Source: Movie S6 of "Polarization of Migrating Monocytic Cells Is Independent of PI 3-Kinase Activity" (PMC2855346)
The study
The authors use human monocytic THP-1 cells carrying an added receptor, the α2A-adrenoceptor, to study chemotaxis. A micropipette releases attractant, and they film cell shape, receptors and signalling by confocal time-lapse.

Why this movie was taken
It is the control (no inhibitor) for testing PI 3-kinase signalling when the attractant source is moved. Cells are on Matrigel-coated glass; the pipette dispenses 300 nM UK 14'304, an agonist of the added receptor. PH (red): PH-PKB-mCherry, a probe that binds PIP3, the PI 3-kinase product. YFP (yellow): the tagged receptor α2AAR-YFP/CFP, used as reference. Phase: transmitted light (DIC). Ratio: false colour of red/yellow; no colour key is visible in the frames seen. The views seem to play one after another, each full screen (first frame PH, last frame Ratio), so time probably restarts with each label. Frames 5 s apart, 63× magnification; no clock or scale bar is visible in the frames seen.

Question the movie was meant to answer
Where is the PIP3 probe in the cell, and how do its location and the cell's shape relate over time as the attractant source is moved?

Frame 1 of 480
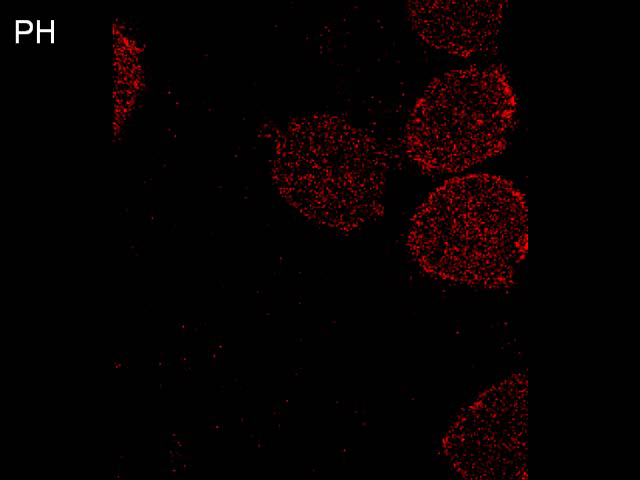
These THP-1 monocytic cells can sense UK 14'304 through the added α2A-adrenoceptor, a receptor that typically couples to Gi. In leukocytes, Gβγ released from Gi activates PI 3-kinase, which makes PIP3 on the inner face of the plasma membrane, while phosphatases such as PTEN and SHIP remove it. PH-PKB-mCherry shuttles between cytosol and membrane, so it gathers wherever PIP3 is being made faster than it is lost, often at a protruding, actin-rich front. Moving the pipette tests whether that PIP3 patch follows the attractant and whether the cell's shape turns with it. The receptor-YFP serves as reference, because a folded or thick membrane region can look bright without any extra PIP3.

At this moment most of the probe is cytosolic: it fills the cell bodies with a grainy signal, and most cells are rounded. The central cell has no convincing PIP3 cap, though faint signal just outside its body suggests small, thin protrusions. Two neighbours on its far side have a modestly brighter rim, strongest in one along the edge facing away from the central cell, which may be local PIP3 or simply membrane seen edge-on. The pipette is not visible in this channel, so I cannot yet relate that asymmetry to the attractant.

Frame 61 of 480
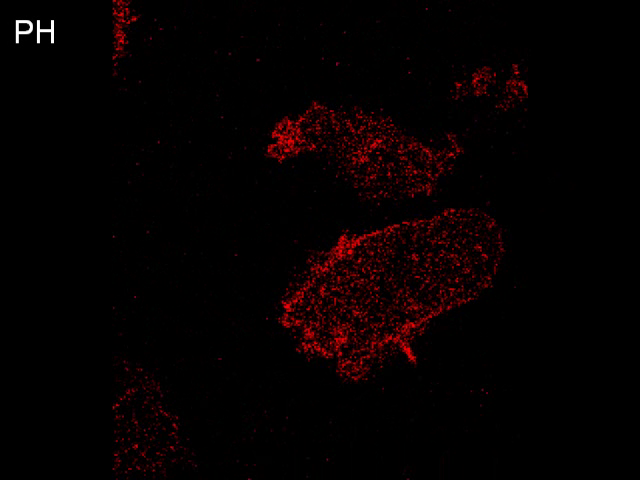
The lower far-side neighbour breaks symmetry and becomes a polarised, migrating cell within just under three minutes. It first sends out a thin process, already present by 0:30, that lengthens and by about 1:25 is replaced by a broad lobe. PH-PKB is sparse in that lobe except along one margin, then is dense in its folds and front from about 1:40, so strong enrichment follows the early spreading here; a focus change just before makes the jump look more sudden. Probably Gβγ-activated PI 3-kinase makes PIP3 there and Rac-driven actin feeds back on it, but folded membrane could add brightness until the receptor reference is seen. The body then flows into the lobe, leaving an elongated cell with a smooth, weakly labelled rear and a patchier front, plus a bright side spike.

The central cell extends a lobe the same way, and its tip is now probe-rich. Their shared direction suggests a common attractant source, though the pipette remains unseen. In the lower neighbour, the earlier brighter far rim did not predict the front.

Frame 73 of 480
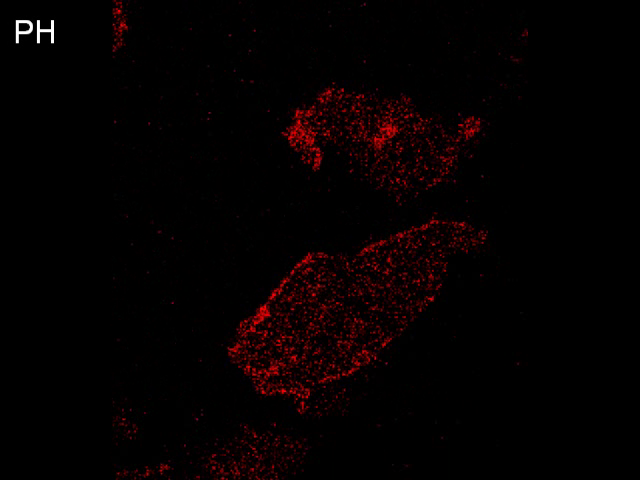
The lower cell smooths its surface and holds its ground, while keeping more probe at its front than at its rear. Over about 30 s its leading edge barely advances, the folds flatten, the side spike is resorbed, and PH-PKB settles into a thin front rim roughly twice as bright as the cytosol, whereas the rear rim is about as bright as the cytosol. PIP3 is therefore probably still being made mainly at the front, although residual membrane folding could add to the signal. A faint lobe outside the brighter margin near the front resembles a bleb, but it could be a thin lamella. In the last frame the field slips sideways partway through the scan, so the apparent waist and tapering rear are not a change of shape or a surge.

The central cell does not advance either: its tip stays probe-rich yet draws back slightly and bends, while a cluster brightens in its body and a small knob persists at its opposite end. Here probe enrichment and advance come apart, so the shared direction I noted earlier is weaker evidence for a common source.

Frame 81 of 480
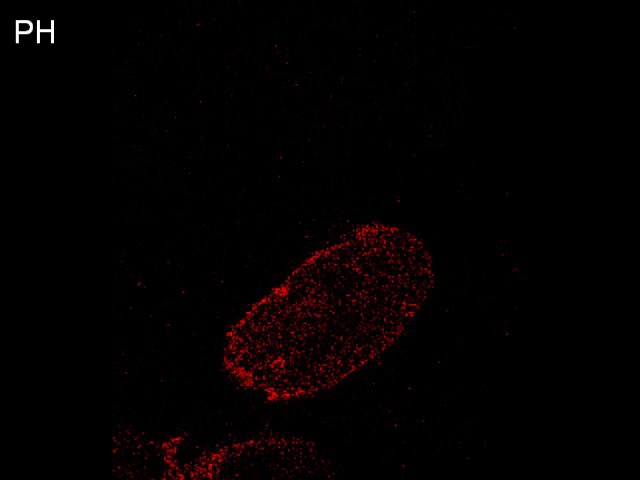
The lower cell holds an oval shape and gains almost no ground for about 20 s, yet PH-PKB persists along its flank and gathers in patches at the front, at about twice the cytosolic level. By the end some also lies at its rear shoulder. This suggests that PIP3, or folded membrane, can be held locally without driving net advance. The small spike beside the front is gradually resorbed. The rest of the field catches up with the sideways slip at the start of this interval, so that shift is not migration.

The central cell keeps its probe-rich hooked tip as its body cluster fades, and a neighbour beyond it comes into view. Both then vanish within one frame. Disturbance by a moving pipette is possible, either detaching them or displacing that part of the sample mid-scan, but it is not cell migration at this speed.

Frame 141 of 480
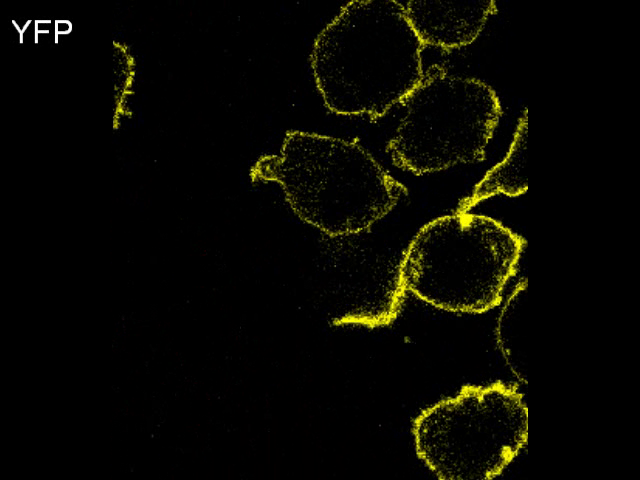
The lower cell reverses its polarity by building a new front at its former rear. PH-PKB at the rear shoulder grows within about 30 s into a ruffled patch while the old front is still labelled. The old front then loses most of its probe, and about 85 s into the reversal a broad, probe-rich lobe spreads from the former rear. PI 3-kinase is probably now most active there, as expected if the pipette was moved to that side, but the pipette is unseen and spontaneous repolarisation is possible. The rear-shoulder signal in my last note was therefore the start of a new front.

The receptor view then replays the experiment from its start. α2AAR-YFP outlines the whole plasma membrane, with some internal spots, so the cell can probably sense attractant all round. The same cell extends its thin process by 0:30, and just before 1:00 it is longer, bent and strongly receptor-labelled, with faint signal beside it that may be the emerging lobe. Stacked membrane therefore probably contributed to the probe's brightness during this early spreading; the later reversal still needs its receptor comparison.

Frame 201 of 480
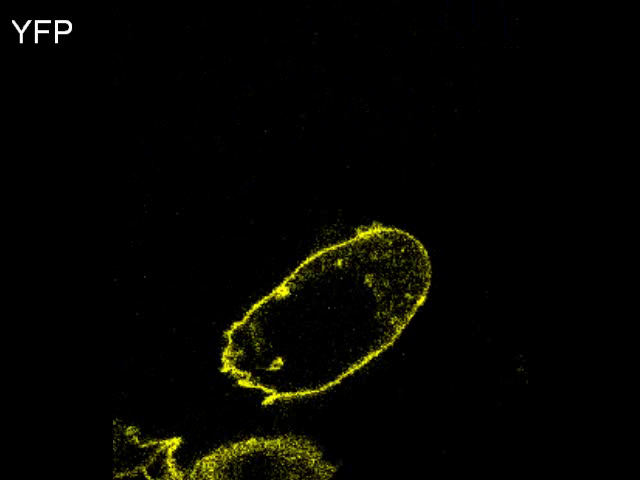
The receptor reference shows the lower cell spreading, then smoothing its surface while staying polarised. Within about 30 s the thin process becomes a broad lobe joined by a neck. The body flows in over the next 30 s, probably as actin pushes the front and myosin contracts the rear. α2AAR-YFP is dense in the folds, which by about 2:20 crowd the front and shoulders, so stacked membrane explains part of the earlier probe brightness. It does not explain all of it: from about 1:45, front membrane carries roughly one and a half to two times as much probe as rear membrane of the same receptor brightness. The folds then flatten or shift along the flanks, leaving a smooth oval by 3:50.

The smooth rear keeps a strong receptor rim where the probe was weak, so PIP3 signalling is polarised while the receptor is not. At 3:50, however, a small receptor-labelled ruffle marks the rear shoulder, so the probe signal there may include folded membrane.

The central cell's tip and body cluster also carry receptor, weakening them as PIP3-specific signals. Its disappearance recurs, as expected for a replay.

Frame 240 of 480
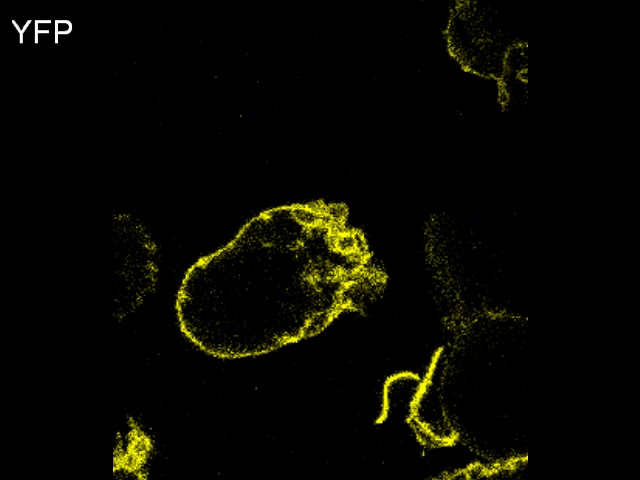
The cell reverses by growing a new front while dismantling the old one, without first turning its body. The rear-shoulder ruffle becomes a knob by about 4:05. At 4:25 it is a large folded patch, while the old front is still ruffled and the body has rounded up, so two fronts seem to compete. The new one spreads across the former rear as a broad lobe by about 5:05 and is heavily ruffled by 5:40; the old front smooths into a rounded rear. A rounded neighbour touches the old front's flank from about 4:15 to 4:45, but the ruffle came earlier, so contact alone is unlikely to explain the reversal.

α2AAR-YFP still rims the smooth new rear, so the receptor stays distributed while signalling downstream flips. Its density in the new folds means stacked membrane added to the probe signal here too, but set against the probe view the new front ends with two to three times the rear's probe per receptor, so PIP3 itself has moved to the new side. All cells shift together, but relative to the neighbour, the new front advances while the rear barely follows after 5:05.

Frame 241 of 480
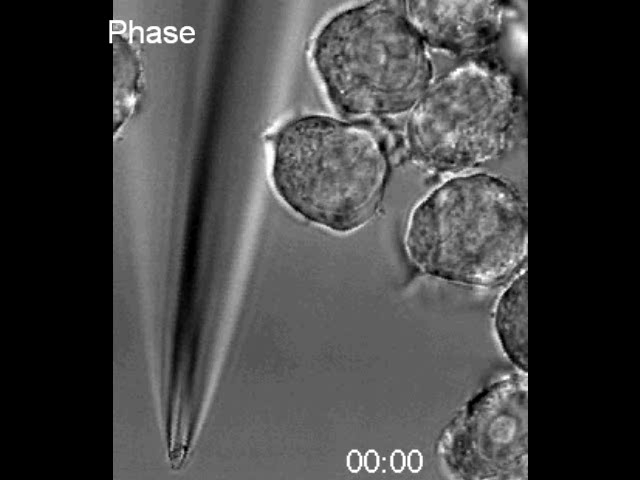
The cells are back at their starting state: the clock reads 00:00, so the polarised cell has not rounded up again. Transmitted light now shows the attractant source. The pipette tip is in focus in open space, roughly three cell diameters from the central cell and its lower neighbour, so both should sense a gradient rising toward it, although the released agonist itself is invisible.

The cells are still mostly rounded, with small spikes. What is probably the lower neighbour, judged by position, already has a thin process and a faint veil on its tip-facing side, which could be the seed of its first front or just basal probing. The central cell's spike points elsewhere, so not every protrusion is guided.

The lower cell's first front, later its smooth rear, faced roughly this way. That restores some support for the common source I had weakened, but the reversal still needs the pipette's later position.

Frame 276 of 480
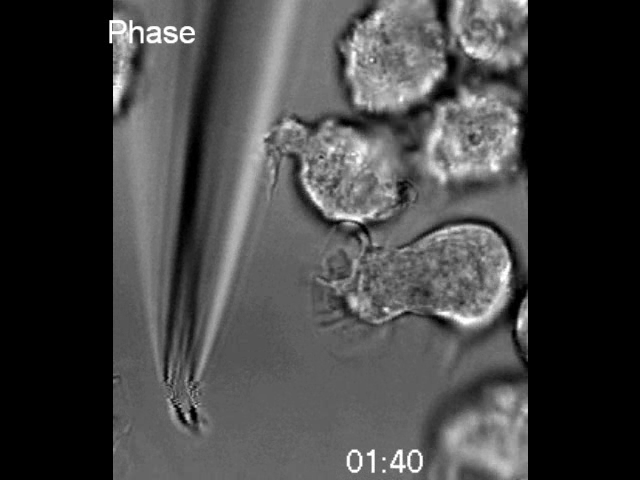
The lower neighbour now commits to its first front on the side facing the pipette tip, supporting my idea that its thin process was the seed. The process lengthens by 15–30 s while the body rounds up. A faint lobe spreads beside it by 50 s and widens through 80 s. By 100 s the cell is pear-shaped, with ruffles and fine spikes leading and a smooth rear. Branched actin growth downstream of Gi signalling probably spreads the lobe along the Matrigel, and myosin contraction may then help push cytoplasm in. A focus change before 100 s exaggerates how suddenly the front appears.

The central cell grows a knob from its spike, and the extension then bends toward the tip, suggesting that a misplaced protrusion can be steered. Several neighbours stay rounded. The pipette jogs only slightly, away at 00:30 and back at 01:10, so its general direction still holds.

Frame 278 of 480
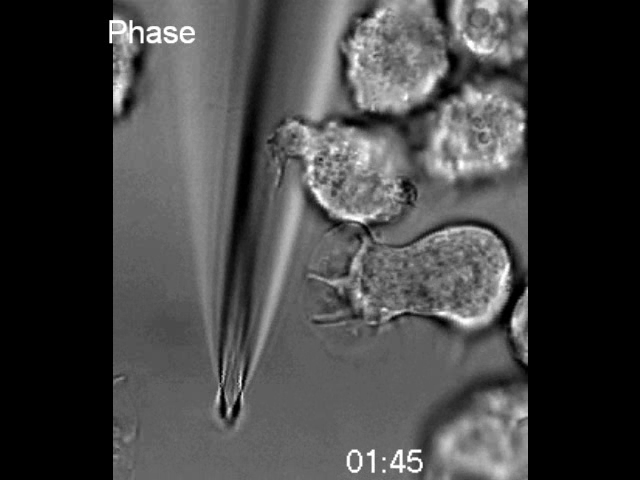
The attractant source is being moved closer, so the cells probably meet a higher agonist level from nearly the same side, though the gradient itself is invisible. The pipette tip, smeared at 01:40, is sharp 5 s later and about half a cell diameter nearer, leaving it roughly one cell diameter from the lower neighbour's front. A small agonist should re-spread over such distances in about a second, but signalling and actin usually need longer to remodel a front.

The lower cell's thin lamella looks wider and rounder ahead of its body, with two straight spikes projecting through it. Because its rear and body hardly advance, this is probably continued Rac- and Arp2/3-driven spreading rather than a new response, with a slight focus change perhaps sharpening it. The central cell keeps its bent, knobbed extension; its small sideways shift, shared by a rounded neighbour, suggests disturbance by the pipette move rather than migration. This is not yet the reversal test.

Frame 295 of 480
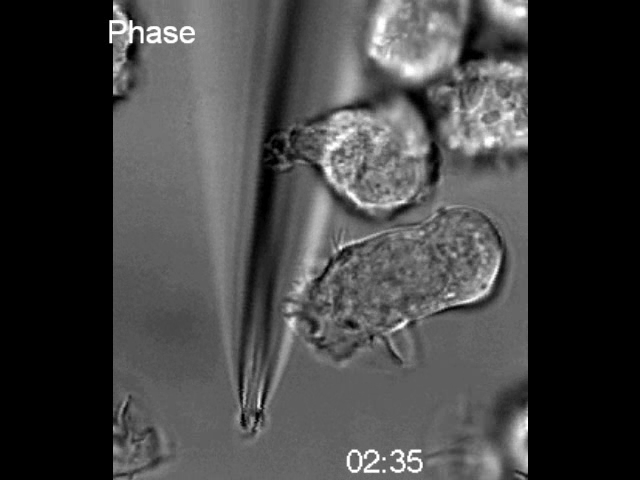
The lower cell now moves from spreading to net migration, and it turns toward the attractant. By 02:10 granular cytoplasm has filled the thin lamella and the waist has largely gone, while the rear barely follows. The rear then advances from about 02:15 to 02:35, and the long axis tilts so that the ruffled front points more toward the pipette tip. This order fits actin-driven spreading followed by myosin-driven retraction and release of rear adhesions, although neither is labelled. The earlier spikes disappear into the filled front, while a fin-like ruffle on the pipette-facing flank suggests lateral protrusion helps the turn. Fine spikes appear on the opposite shoulder by 02:25.

The central cell's extension broadens and stays ruffled, but its body does not advance. Its rear knob flattens, and the spike aimed toward the tip is lost by 02:25, weakening my claim that this protrusion was being steered. Pipette and cells mostly drift together, so the source's direction changes little.

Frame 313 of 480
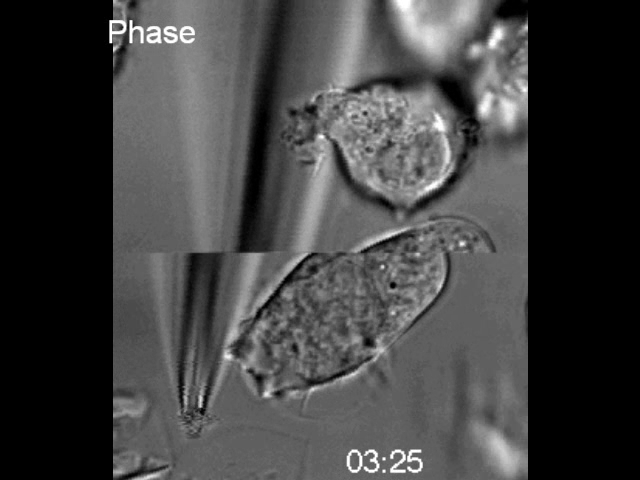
The lower cell pauses its advance but keeps turning toward the source. Its rear stays almost in place through 03:15 while the front swings further toward the level of the pipette tip. The waist fills out and the front loses its coarse ruffles by 03:25. Continued protrusion on the pipette-facing side over an anchored rear could produce this turn. A thin, curved lamella braced by a spike persists on that flank until 03:15, so smoothing here means less folding, not loss of polarity, which fits the thin PIP3 rim seen at this stage.

The central cell's granular cytoplasm broadens toward the neck of its extension, but the tip draws back slightly. A clearer, nucleus-like area lies rearward, a knob is again visible there, and the body pulls into a point beside the lower cell. It polarises without migrating.

At 03:25 pipette and cells are cut and offset equally mid-scan, the same field slip seen at this moment in the probe and receptor views, so nothing moved.

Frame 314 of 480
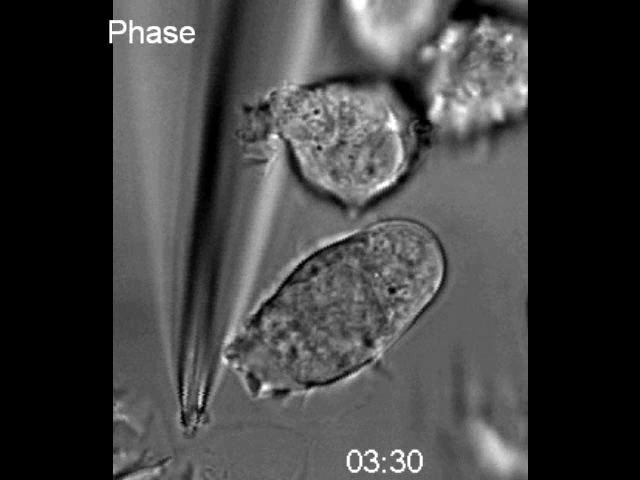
The cells do not visibly change behaviour in these 5 s. The rest of the field has caught up with the mid-scan shift, moving the central cell, its neighbours and the pipette shaft together, while the lower cell's front and the pipette tip stay in place. None of this is migration.

The now uncut lower cell is clearly polarised. Its rounded rear is smooth, probably under actomyosin tension, and its narrower front still bears compact folds and short spikes, so the ruffle loss I described was only partial. That front faces the pipette tip, about a quarter of a cell length away, showing alignment with the source before any reversal test. Fine filaments on the flank away from the pipette may be retraction fibres or small filopodia.

The central cell keeps its ruffled extension and its point toward the lower cell's rear. A narrow gap remains there, so the frame does not show that contact pulls it into shape.

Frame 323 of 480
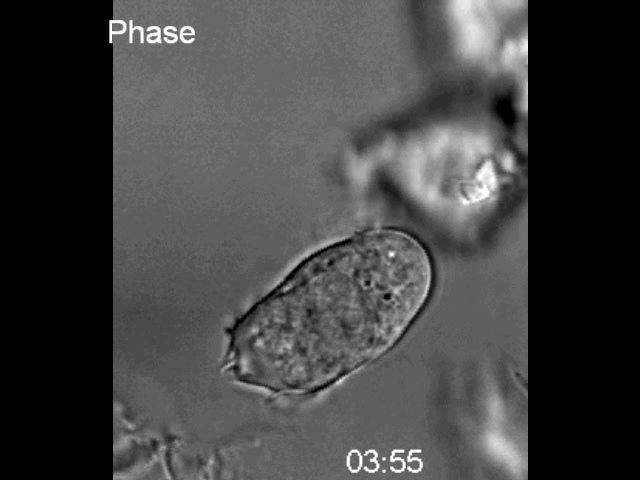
The experiment now reaches its perturbation: the attractant source leaves the lower cell's front, but the cell keeps its polarity for at least the next 10 s. The pipette tip shifts sideways by 03:40 and is gone by 03:45. Old agonist should disperse within seconds, so the persisting front, with its narrow folds and spikes, probably reflects slower relaxation of bound receptor, PIP3 and actin. The cell gains no clear ground and its rear stays smooth, apart from faint roughness on the shoulder at 03:50–03:55. By clock time this matches the receptor-labelled ruffle noted earlier, perhaps the seed of the new front, though the pipette's new position is unseen.

The central cell and its neighbour are abruptly displaced and defocused at 03:50, and the central cell comes partway back by 03:55. The moving pipette or its flow probably lifted them, explaining their earlier disappearance. The lower cell stays sharp, so it remains well attached. The displaced cell now lies close to its rear, so mechanical disturbance must also be considered.

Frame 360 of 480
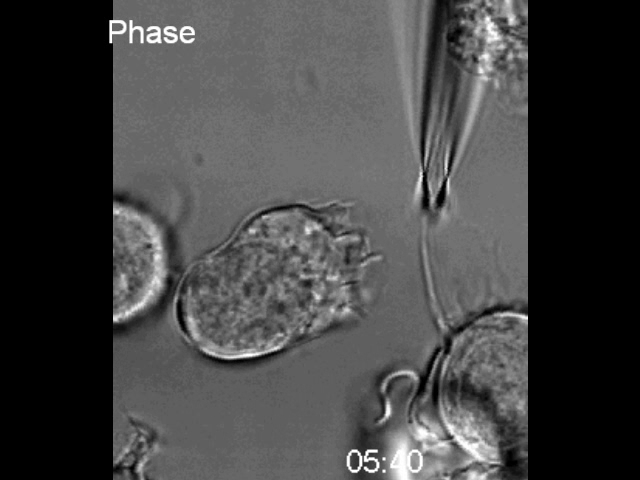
The lower cell rebuilds its front toward the relocated attractant. At 04:00 the pipette tip is back in view beyond the former rear, which makes guidance a better explanation than the spontaneous reversal I left open. The first ruffle is already rising then on the rear shoulder rather than at the pole nearest the tip, perhaps because the old rear's contractile cortex resists protrusion there; in neutrophil-like cells, myosin II makes a strong rear unresponsive to new receptor input [PMC8595366]. By 04:30 the body has rounded while spikes persist at the old front, so both ends are briefly active. A lamella sweeps across the tip-facing side by 04:45 and fills with granular cytoplasm by 05:05. The old front then smooths into a rear. Receptor and PI 3-kinase signalling has probably shifted Rac-driven actin to the new side, with myosin contraction dominating at the old one.

By 05:40 the cell is polarised toward the tip, but its rear has barely advanced. A newly visible neighbour's thin process lengthens toward the tip, possibly also guided. A blebby, rounded cell, possibly the displaced central cell, lies near the old front from 04:00 and smooths.

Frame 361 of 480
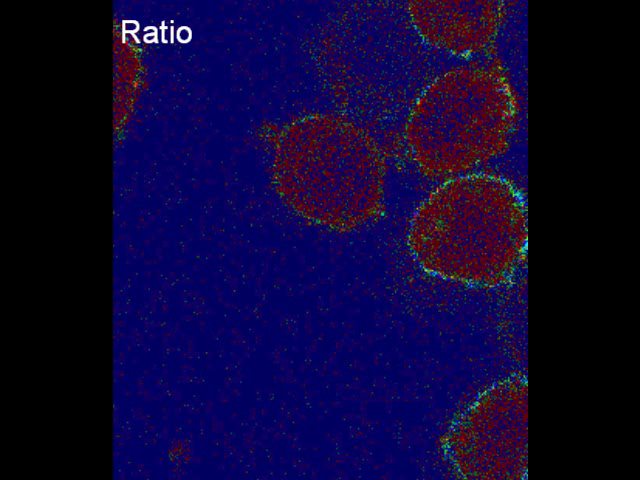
The cells are back in their early, mostly rounded state, so the polarised cell has not rounded up again; this is the ratio view's replay from the start. The ratio now tests PIP3 directly, but only along the membrane. The cytosol and rim differ sharply, probably because PH-PKB-mCherry fills the cytosol while α2AAR-YFP sits mainly at the surface. With no colour key, I take cytosol as high ratio and most of the rim as lower, which fits mostly unrecruited probe and low basal PIP3.

The lower neighbour's rim is receptor-dominated nearly all round, with no convincing PIP3 cap on its future front side. Its edge facing away from the central cell is among the most receptor-dominated parts, so the brighter probe rim I first noted there was probably extra membrane rather than local PIP3. The central cell's rim stands out less from its cytosol, perhaps reflecting lower receptor expression or some probe recruitment. Ratios in its spikes are too noisy to interpret.

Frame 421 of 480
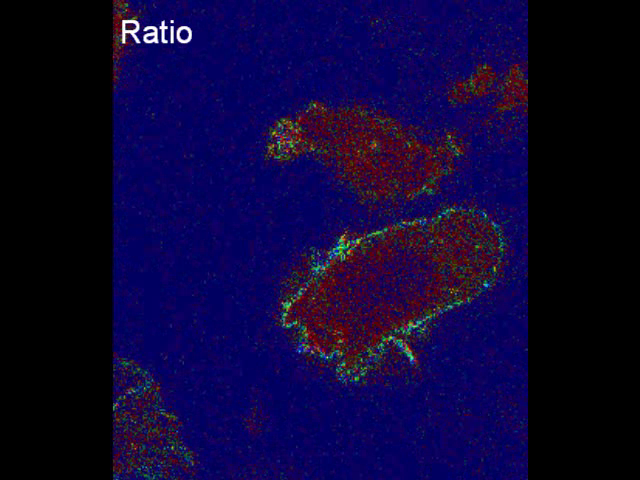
The lower neighbour builds its first front from receptor-rich membrane without a PIP3 cap leading the way, but PIP3 then concentrates in the front as the body follows. Its thin process (about 0:10–1:00) carries roughly the same probe per receptor as the body's rim, and the broad lobe that spreads until about 1:30 carries the same or less. PI 3-kinase may therefore start the protrusion with too little PIP3 to polarise the probe, or actin may start it largely independently.

From about 1:40, as the body flows in, the front's folds become PIP3-rich: at equal receptor brightness they hold one and a half to two times the rear's probe, and their brightest parts reach about three times the cytosol. Probe-filled cytosol trapped between folds cannot exceed the cytosol itself, so this needs membrane recruitment, perhaps reinforcing Rac-driven actin. The difference persists at 2:50, when the cell is a smoother oval, although receptor-rich membrane makes it easy to miss in the false-colour view.

Polarised PIP3 therefore follows the first protrusion rather than preceding it. The central cell's tip is mixed and no richer in probe per receptor than the rest of its membrane, so it is no clear PIP3 hotspot.

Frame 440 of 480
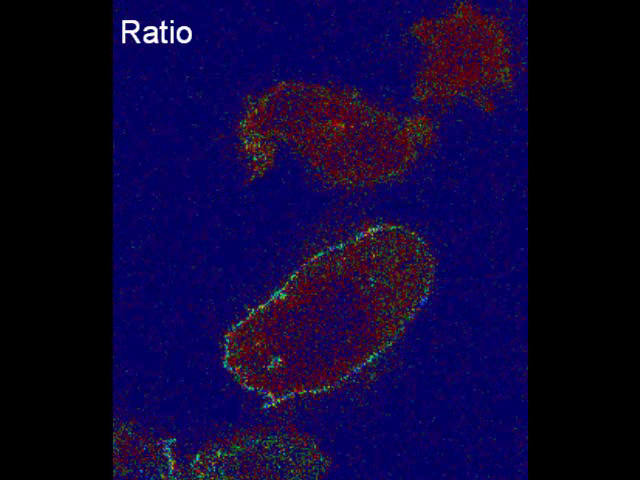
The lower cell flattens its surface folds while keeping its elongated shape, and PIP3 stays polarised along with it. From about 2:50 to 3:45, its flank ruffle shrinks first, then the spike and veil on the opposite flank, until only a small spur remains beside the front. The front's rim becomes thin, so the false colour looks much the same all round, but it still holds about twice the old rear's probe per receptor at 3:20 and roughly one and a half times at 3:45, when the rear's share has risen slightly. Smoothing therefore reflects less folding, not loss of PIP3: local PI 3-kinase activity and a polarised cytoskeleton are both maintained without net advance.

The rear shoulder facing the central cell has a tiny bump by about 3:20, before the pipette leaves, and its rim thickens by the end. Receptor and probe rise there together, so this looks like gathering membrane that carries PIP3 rather than a burst of PIP3 alone. It may prefigure the new front.

The central cell's tip bends into a deeper hook and its rear knob persists, both mixed in ratio. The whole-field shift is not migration.

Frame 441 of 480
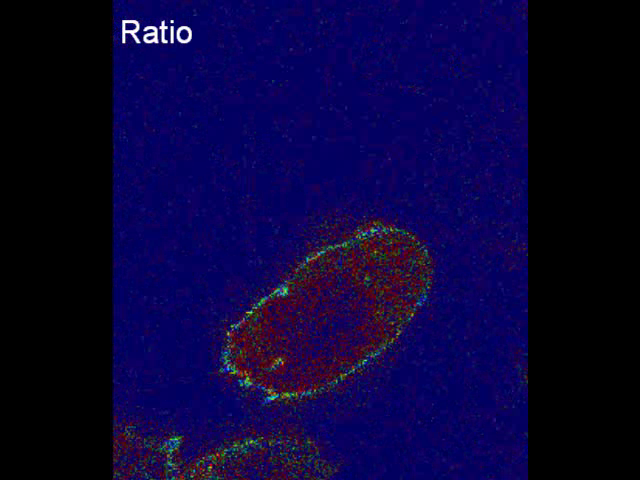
The lower cell keeps its old polarity just after the pipette has left, which it did by 03:45 in the transmitted-light view. Its outline stays elongated, and the old front's rim still carries about one and a half times the old rear pole's probe per receptor. Membrane PIP3 and cytoskeletal polarity thus outlast the source by at least several seconds, although small receptor-rich folds on the flank and around the front keep the ratio low in appearance.

The rear shoulder's rim looks slightly thicker and more mixed in ratio, matching the roughness seen there at about this time. It is already about as probe-rich per receptor as the old front, while the pole beside it is not. This may be the start of the new front, with PIP3 present from the outset, but it does not show PIP3 arriving before the membrane change. The faint grainy veil just outside it could be a thin, out-of-focus lamella or blur from the displaced cell.

The central cell and its neighbour vanish in one step, coinciding with their displacement and defocusing at about 03:50. They were most likely lifted from the confocal plane, so their disappearance reports neither migration nor a loss of PIP3 or receptor.

